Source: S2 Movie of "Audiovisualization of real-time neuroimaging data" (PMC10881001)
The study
The authors turn brain imaging recordings into colour-coded movies with matching sound. One example images the dorsal cortex of the same head-fixed mouse awake and then under anaesthesia.

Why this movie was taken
It is the anaesthetised half of that pair (label "Ketamine"; ketamine/xylazine 115/11.5 mg/kg, intraperitoneal). A Thy1-GCaMP6f mouse, with the calcium sensor in excitatory neurons, is imaged by wide-field optical mapping through thinned skull; brighter means more neural activity, after correction for haemodynamics. Front of the brain is at the top. Left ("Raw"): GCaMP signal. Middle ("Model"): the data rebuilt from 18 time courses and their spatial maps, using regions defined by clustering the awake recording. Right ("Color"): the same model, each component in a fixed colour from red (front) to blue (back), so colour marks position, not strength. In the colour movie, values below baseline are black. Imaging rate about 10.4 Hz; the printed clock runs 0.0 to 24.9 s. Scale bar 2 mm. The soundtrack assigns higher notes to more frontal components.

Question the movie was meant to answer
How is neural activity distributed over the dorsal cortex in space and time under ketamine/xylazine, for comparison with the awake state?

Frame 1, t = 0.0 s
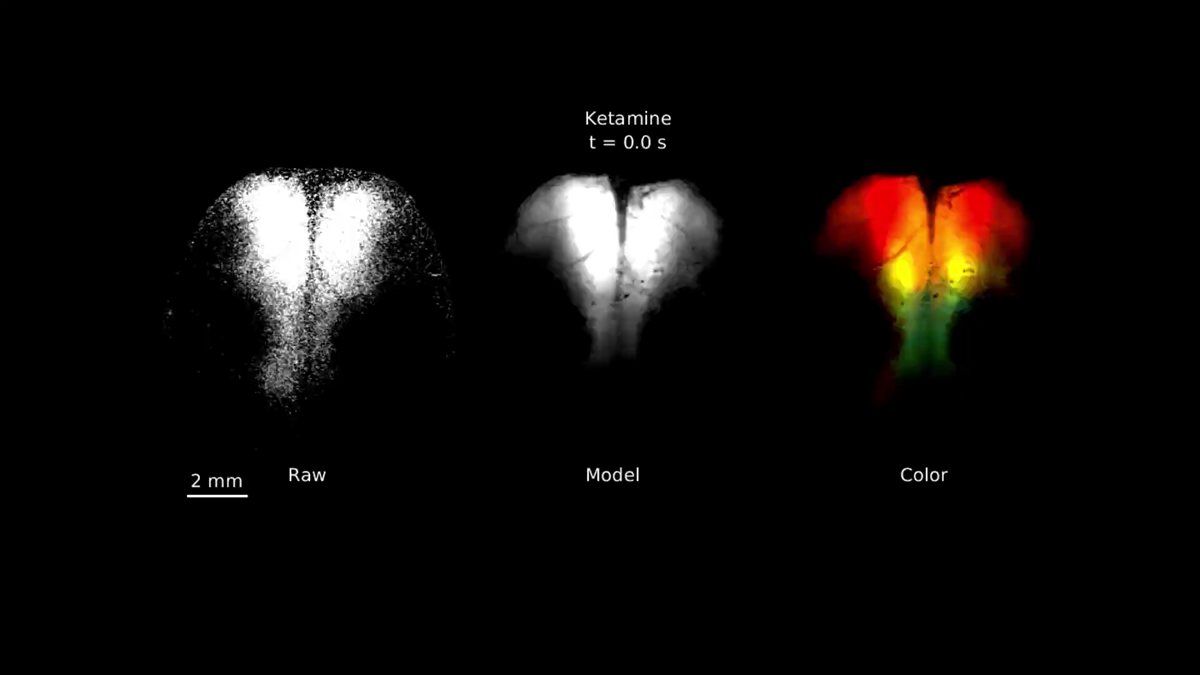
The dorsal cortex of this mouse is a sheet of interconnected areas: motor areas in front, somatosensory cortex to the side, retrosplenial cortex along the posterior midline and visual cortex behind. Its excitatory neurons carry GCaMP6f, so firing and synaptic drive that let calcium into cell bodies, dendrites and axons raise the signal, summed over thousands of cells per pixel. When the animal is awake, sensory input, movement and neuromodulators keep these areas active in varied combinations. Here ketamine blocks NMDA receptors, while xylazine, an α2-adrenergic agonist, suppresses noradrenaline release. In other work this mixture drives slow alternation between depolarised, firing Up states and silent Down states, often around 1 Hz. The movie tests how that rhythm is distributed over the cortex.

At this moment the frontal and medial cortex of both hemispheres is strongly active, probably within an Up state. Activity peaks in presumed motor areas beside the midline and continues more weakly into retrosplenial cortex, while posterolateral cortex, including presumed visual areas, is at or below baseline. The near mirror symmetry suggests that callosal connections or shared subcortical input recruit the hemispheres together. The model reproduces the raw pattern, but one frame cannot show whether this activity is rising, spreading or ending.

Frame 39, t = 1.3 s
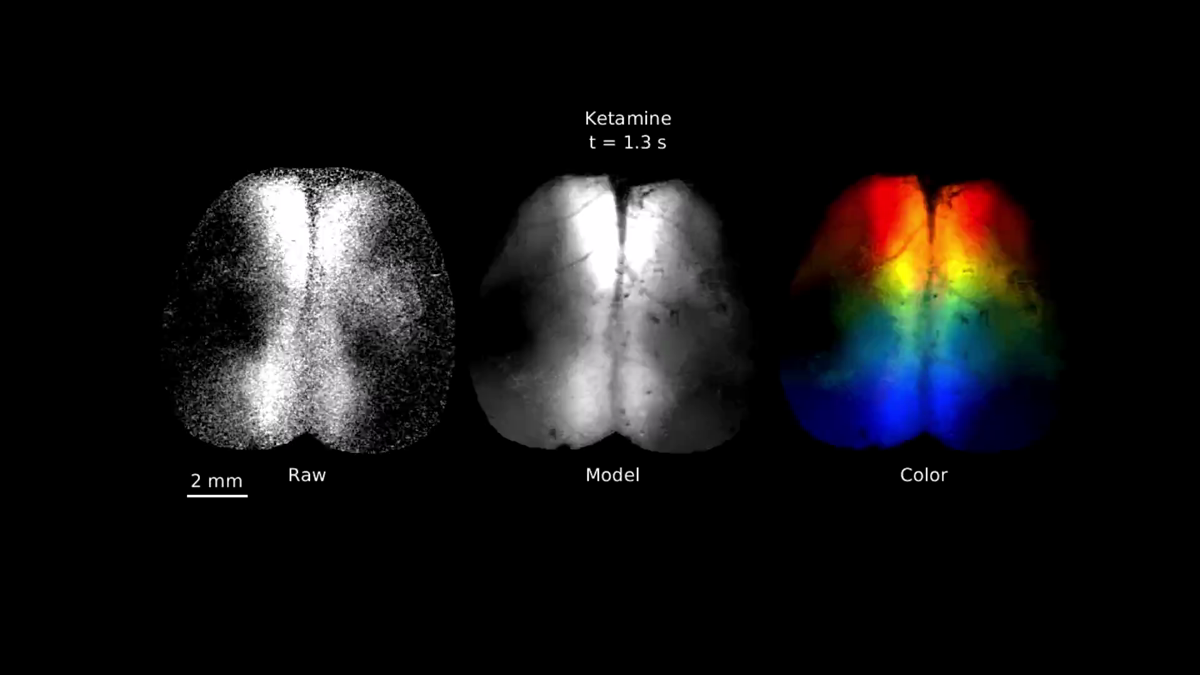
The cortex has completed two Up states and is entering a third, front first. The frontomedial activity of 0.0 s had become nearly global by 0.1 s, so it was the start of an Up state, and by 0.3 s the signal was at or below baseline everywhere. A faint wedge in medial frontal cortex at 0.5 s preceded a second near-global activation at 0.7 s. This fell to sparse remnants by 0.8 s, too abruptly to show any order, and near-silence lasted about 0.3 s. Frontomedial cortex of both hemispheres reignited at 1.2 s, and within about 0.1 s activity reached the posterior midline, while lateral areas still lag.

Such Down states probably follow build-up of potassium currents, synaptic depression and inhibition; as these recover, frontal networks may reignite first. The posteromedial patch outshines the midline cortex ahead of it, so long-range frontal–retrosplenial connections or thalamic drive may contribute alongside local spread, which 10 Hz sampling cannot separate.

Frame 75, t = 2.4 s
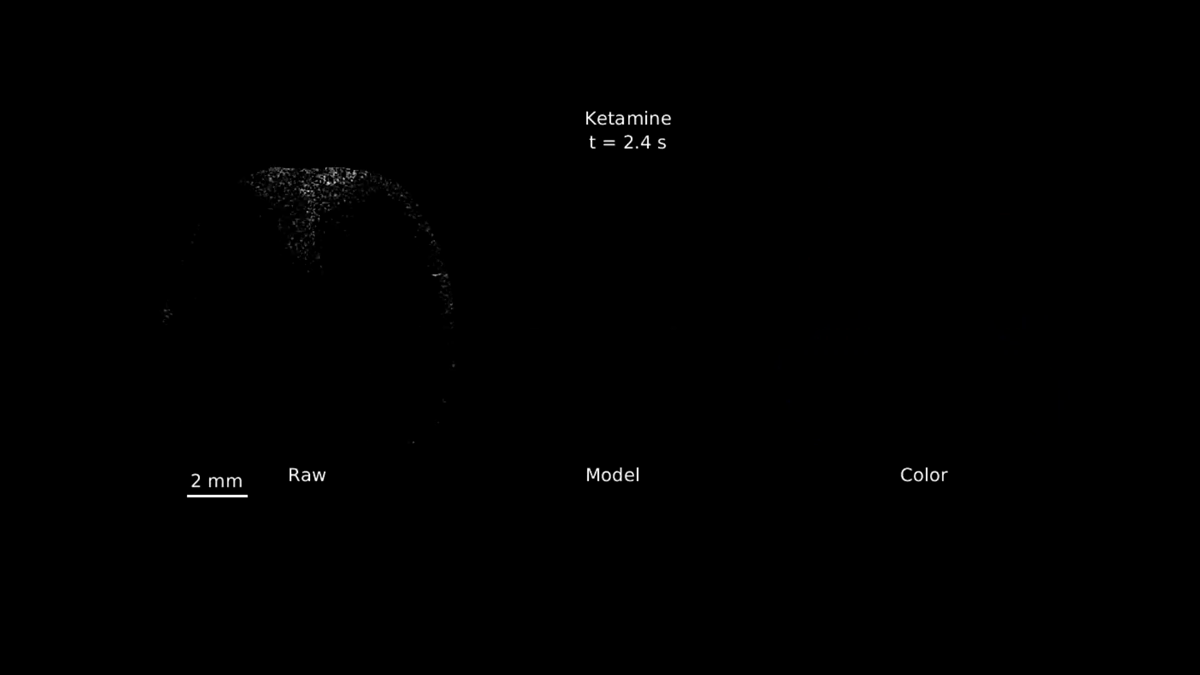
The cortex has finished its midline-led Up state, run another from a different frontal site, and dropped into a collective Down state. At 1.5 s only faint visual and retrosplenial activity was left, and at 1.6 s the dorsal cortex was silent. At 1.7 s paired anterolateral patches, presumed sensorimotor cortex, ignited while the midline stayed near baseline. By 1.9 s almost the whole dorsal cortex of both hemispheres was active, with a relative gap in presumed parietal–somatosensory territory on each side. At 2.0 s frontal areas were nearly silent, posterior cortex was weakly active and presumed lateral somatosensory cortex of one hemisphere was strongest; by 2.1 s almost everything was below baseline.

The front fell silent before the back both times, as expected of front-to-back waves, though local inhibition or thalamic drive could delay lateral shutdown. The starting site moved between consecutive cycles, so more than one frontal pool, or shifting thalamic drive, can start an Up state. Activations at about 0.7, 1.2 and 1.7 s imply nearly 2 Hz, close to the 1.7–1.9 Hz found in two other Thy1-GCaMP6f mice under ketamine/xylazine (PMC7189682). Below baseline need not mean zero firing. The faint medial frontal wedge now visible, absent from the model, resembles the one before the 0.7 s wave and is probably the first hint of recovery.

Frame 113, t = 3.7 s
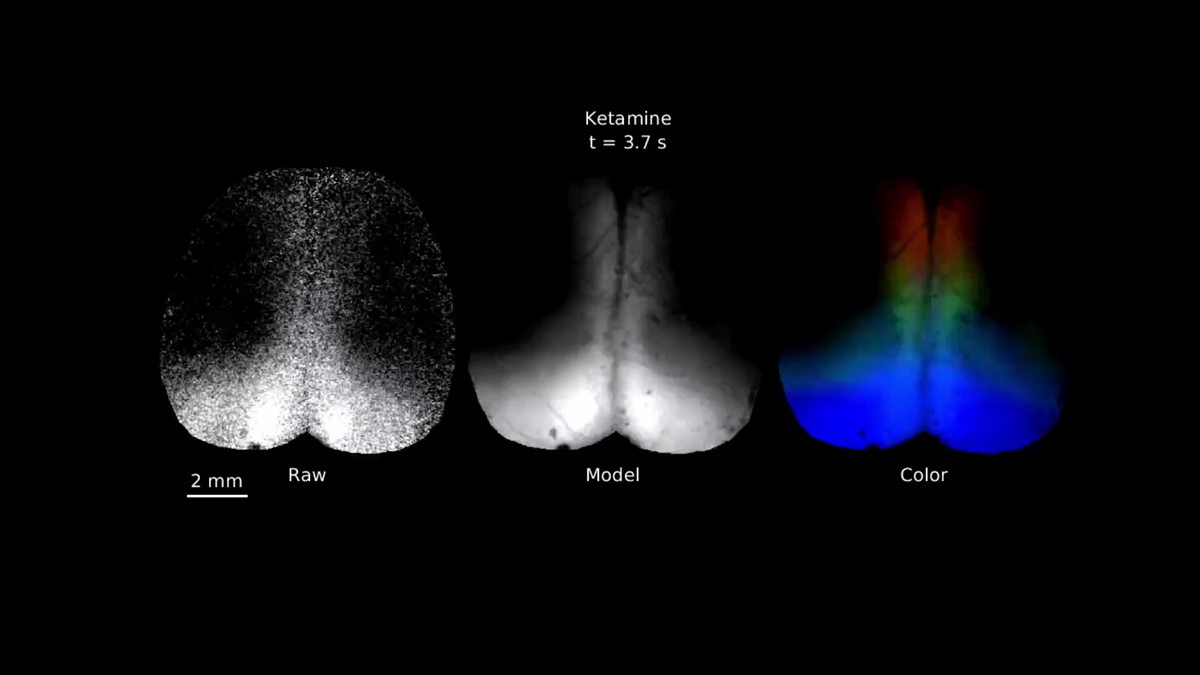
The cortex has run three Up states with alternating medial and lateral starts, and the latest is now draining toward its posterior areas. The medial frontal wedge of 2.4 s was followed at 2.5 s by activity along the midline, already strong in retrosplenial and visual cortex. At 2.7 s only posteromedial cortex remained active, and at 2.8 s paired anterolateral sensorimotor patches ignited. Activity filled frontal cortex by 2.9 s with the back still silent, was nearly global by 3.1 s, and survived at 3.2 s only weakly in presumed lateral somatosensory cortex. After silence until 3.5 s, excitatory neurons were active across nearly the whole dorsal cortex at 3.6 s, strongest along the midline, too fast to resolve their order.

Now frontal and lateral areas have largely shut down, while retrosplenial and presumed visual cortex stay strongly active. Visual cortex even brightened as frontal activity fell, which supports a front-to-back wave over slow calcium decay alone. The lateral remnant followed the laterally started wave and the posterior remnants the midline ones, so the last active site may depend on the route. The 2.8 s start came only about 0.3 s after the previous wave appeared, in anterolateral cortex that wave had recruited weakly; its neurons were perhaps less refractory than medial ones.

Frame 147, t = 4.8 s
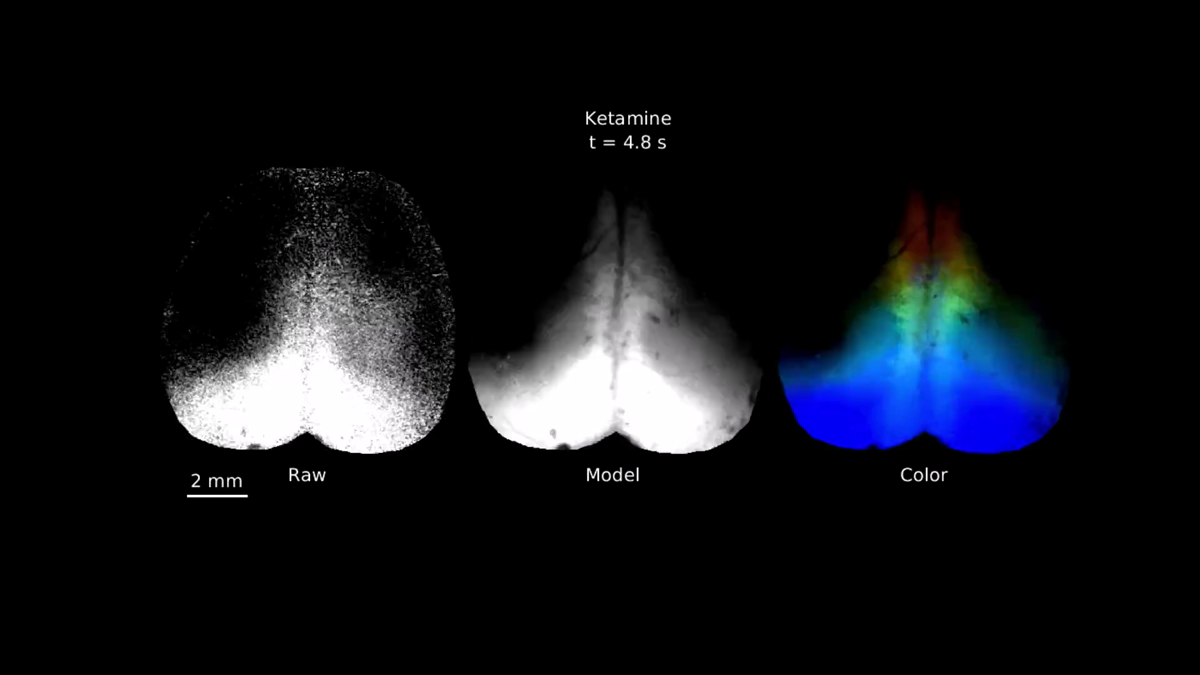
The cortex has run an anterolateral Up state and then a medial one, this time clearly enough to separate late posterior recruitment from mere persistence. Faint anterolateral patches at 3.9 s grew over frontal cortex of both hemispheres by 4.0 s while the back was silent, and activity was nearly global by 4.1 s. At 4.3 s, as this wave ended, somatosensory, parietal and visual territory stayed moderately active while most frontal cortex was quiet. Silence followed at 4.4–4.5 s. By 4.7 s frontomedial cortex was strongly active, with a weaker strip along the posterior midline. Now it has largely shut down, and visual cortex, barely active before, and retrosplenial cortex are the strongest.

Posterior neurons are therefore recruited later, making weaker inhibition alone a poor explanation. The peak shifted more than 6 mm in about 0.13 s, roughly 50 mm/s, above the mean 26–30 mm/s reported under ketamine/xylazine (PMC7189682), so long-range corticocortical or thalamic pathways probably contribute. Lateral starts have followed the previous wave by about 0.3 s and medial ones by about 0.8 s, so a short recovery may favour lateral frontal cortex. Somatosensory–parietal cortex was largely bypassed at 4.7 s despite being active at 4.3 s, perhaps because it was still refractory.

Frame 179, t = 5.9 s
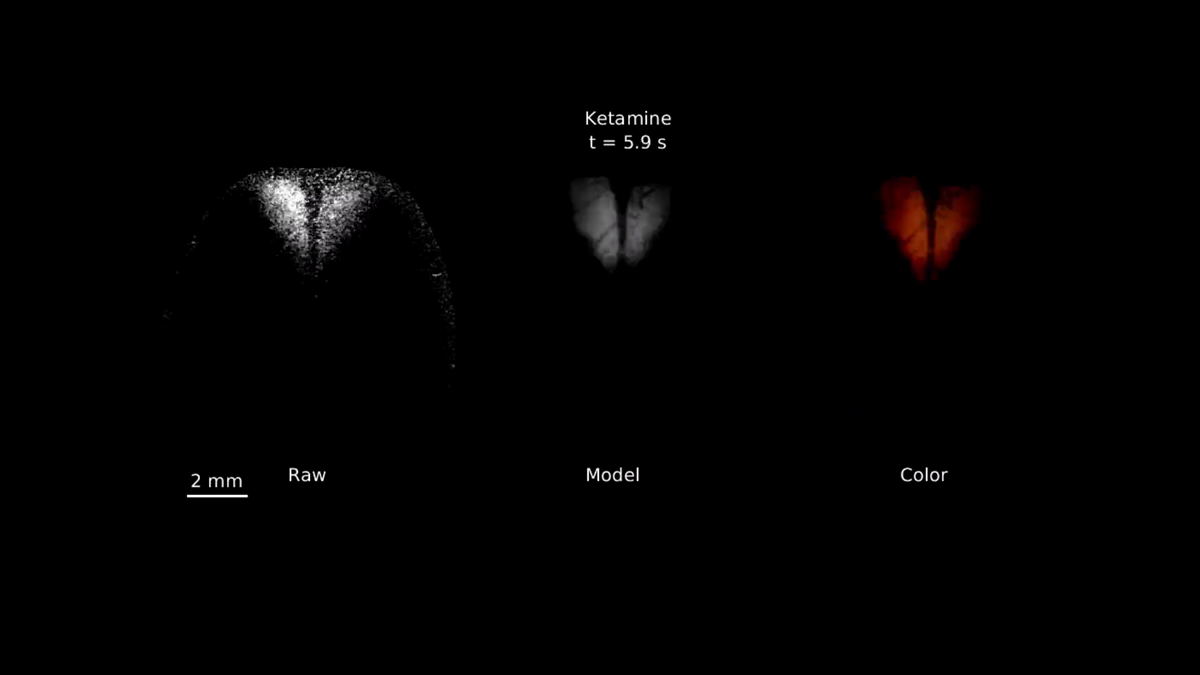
The cortex has completed another Up–Down cycle, and presumed frontal motor cortex of both hemispheres is now igniting alone. The posterior remnant of the 4.8 s wave faded by 5.1 s, and frontomedial cortex ignited without the back at 5.2 s. By 5.3 s the retrosplenial midline and visual cortex were also strongly active, while lateral somatosensory territory was weaker. At 5.5 s only faint retrosplenial and visual activity remained, so the Up state again ended last at the back. The dorsal cortex was silent at 5.6–5.7 s before the present frontal onset.

The onsets at 5.2 and 5.9 s, both without activity above baseline in posterior cortex, show that frontomedial cortex can start consecutive cycles, so the medial–lateral alternation seen before is not obligatory. Frontal networks perhaps recover excitability first or receive earlier thalamic drive. One hemisphere is slightly stronger, but near-simultaneous ignition fits callosal coupling or shared input. Frontal activations at about 4.7, 5.2 and 5.9 s indicate roughly 1.7 Hz here.

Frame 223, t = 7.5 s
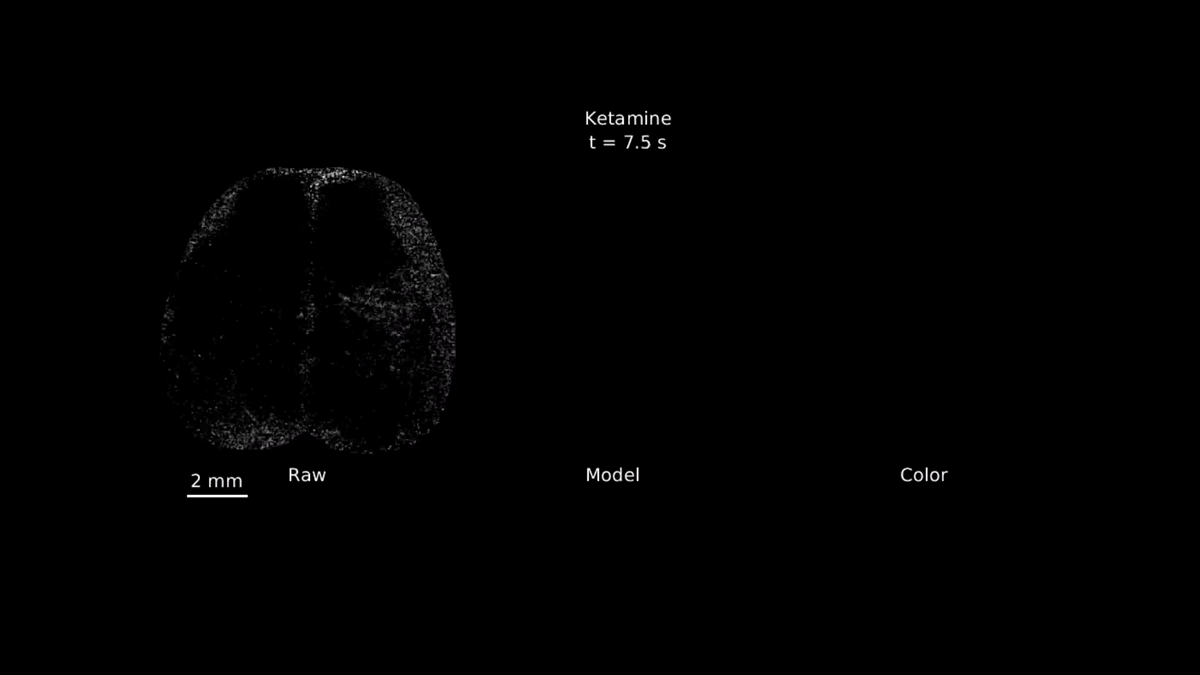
The cortex has run two medially started waves and then a powerful anterolateral one, and has now collapsed into a Down state. The frontal activity of 5.9 s was nearly global at 6.0 s, strongest in retrosplenial and visual cortex, and was gone by 6.3 s. Frontomedial cortex reignited at 6.5 s and the back was intensely active by 6.7 s. At 6.8 s medial frontal cortex was silent while lateral, retrosplenial and visual areas stayed active; near-silence followed at 7.0 s. At 7.1 s frontal cortex reignited in both hemispheres, brightest anterolaterally rather than beside the midline as at 5.9 s.

By 7.2 s excitatory neurons were intensely active almost everywhere except posterior visual cortex, and by 7.4 s visual cortex was strongly recruited while frontal activity faded. The front covered roughly 4 mm in about 0.1 s, again favouring long-range cortical or thalamic pathways. Anterolateral cortex led after a medial wave that had recruited it only weakly, so it may have recovered sooner. Somatosensory–parietal cortex joined fully this time, so its earlier weakness was not fixed.

Strong recruitment may have deepened potassium currents and synaptic depression, ending activity nearly synchronously. Faint lateral and posterior remnants are absent from the model. A fall this steep outpaces GCaMP6f decay, about 140 ms to half in one Thy1 line (PMC4177405), so baseline filtering may exaggerate the silence.

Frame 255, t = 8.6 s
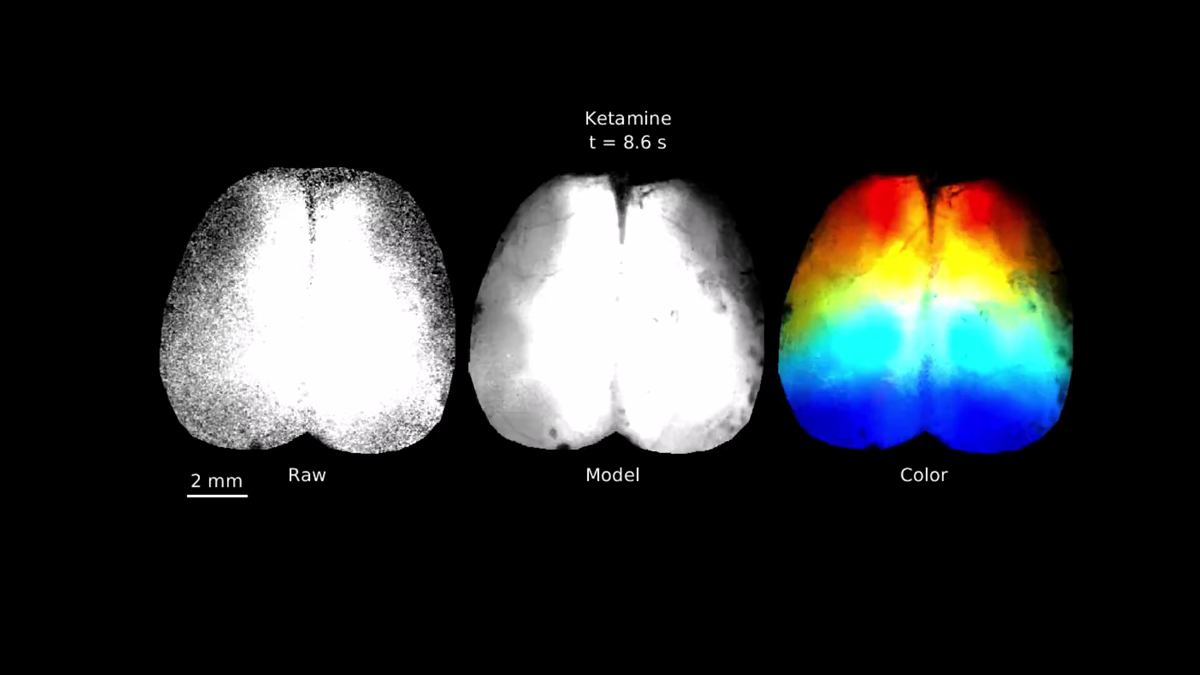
The cortex has run one front-first cycle and then started the next Up state from a different place. At 7.9 s frontal motor areas of both hemispheres ignited, and by 8.0 s excitatory neurons were active almost everywhere; collapse followed by 8.2 s. At 8.4 s a patch about 2 mm wide in presumed somatosensory cortex of one hemisphere fired almost alone, with a faint frontal spot on the same side, perhaps motor cortex reached by direct sensory–motor projections. By 8.6 s both hemispheres are active, and lateral recruitment is stronger on the leading side.

My suggestion that frontal networks recover first is therefore not general. A local pool of somatosensory neurons, or its thalamic input, can apparently lead, with callosal and long-range connections probably recruiting the rest, although a separate frontal onset between samples is possible. The model missed this unilateral focus, probably because its awake-defined components are too broad. Global peaks 0.6 s apart again suggest about 1.7 Hz.

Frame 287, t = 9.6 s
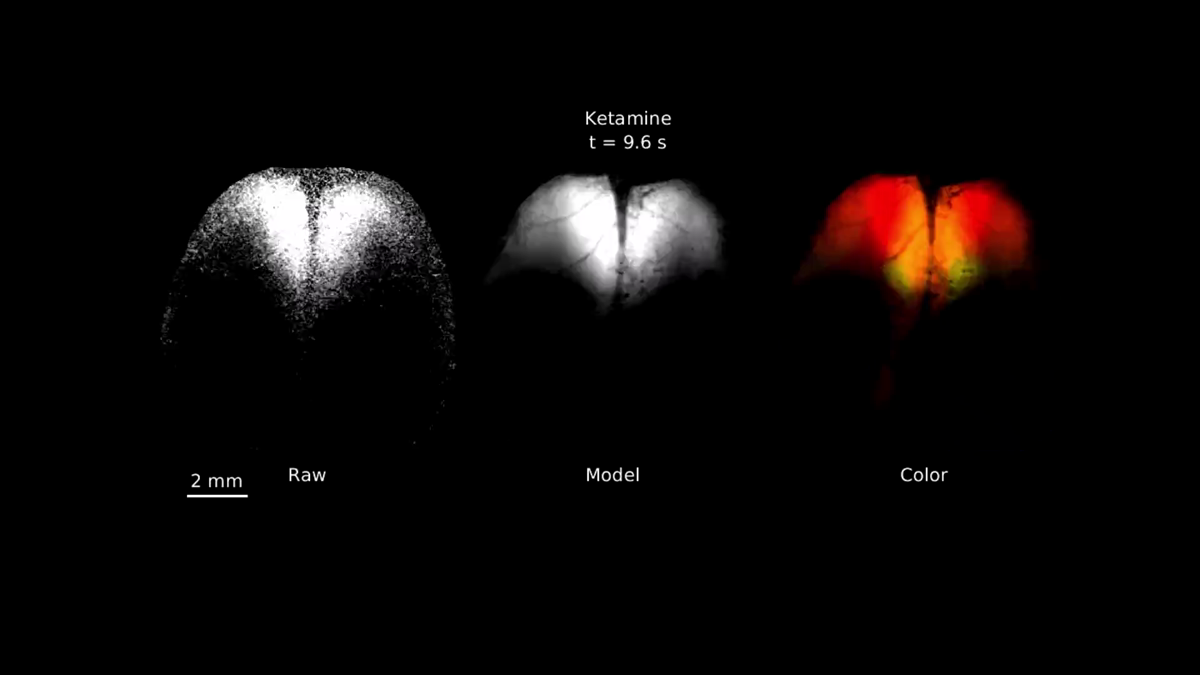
The cortex has gone through a partial Up state, and frontal motor areas of both hemispheres are igniting again. The broad activity of 8.6 s had given way to silence by 9.0 s. At 9.1 s frontomedial cortex reactivated weakly, together with a small somatosensory–parietal patch in the hemisphere that led at 8.4 s, again missed by the model. By 9.2 s retrosplenial and visual neurons were strongly active while frontal and lateral cortex stayed weak or silent.

Up-state strength is thus not passed on unchanged from front to back. Frontal neurons were perhaps still refractory while posterior networks amplified a weak input, or thalamus drove the back directly; a brief frontal peak between samples is also possible. After silence at 9.4–9.5 s, frontal cortex is strongly active with the back below baseline, suggesting its excitability has recovered. Onsets at 9.1 and 9.6 s imply about 2 Hz, near the earlier 1.7 Hz given the coarse sampling.

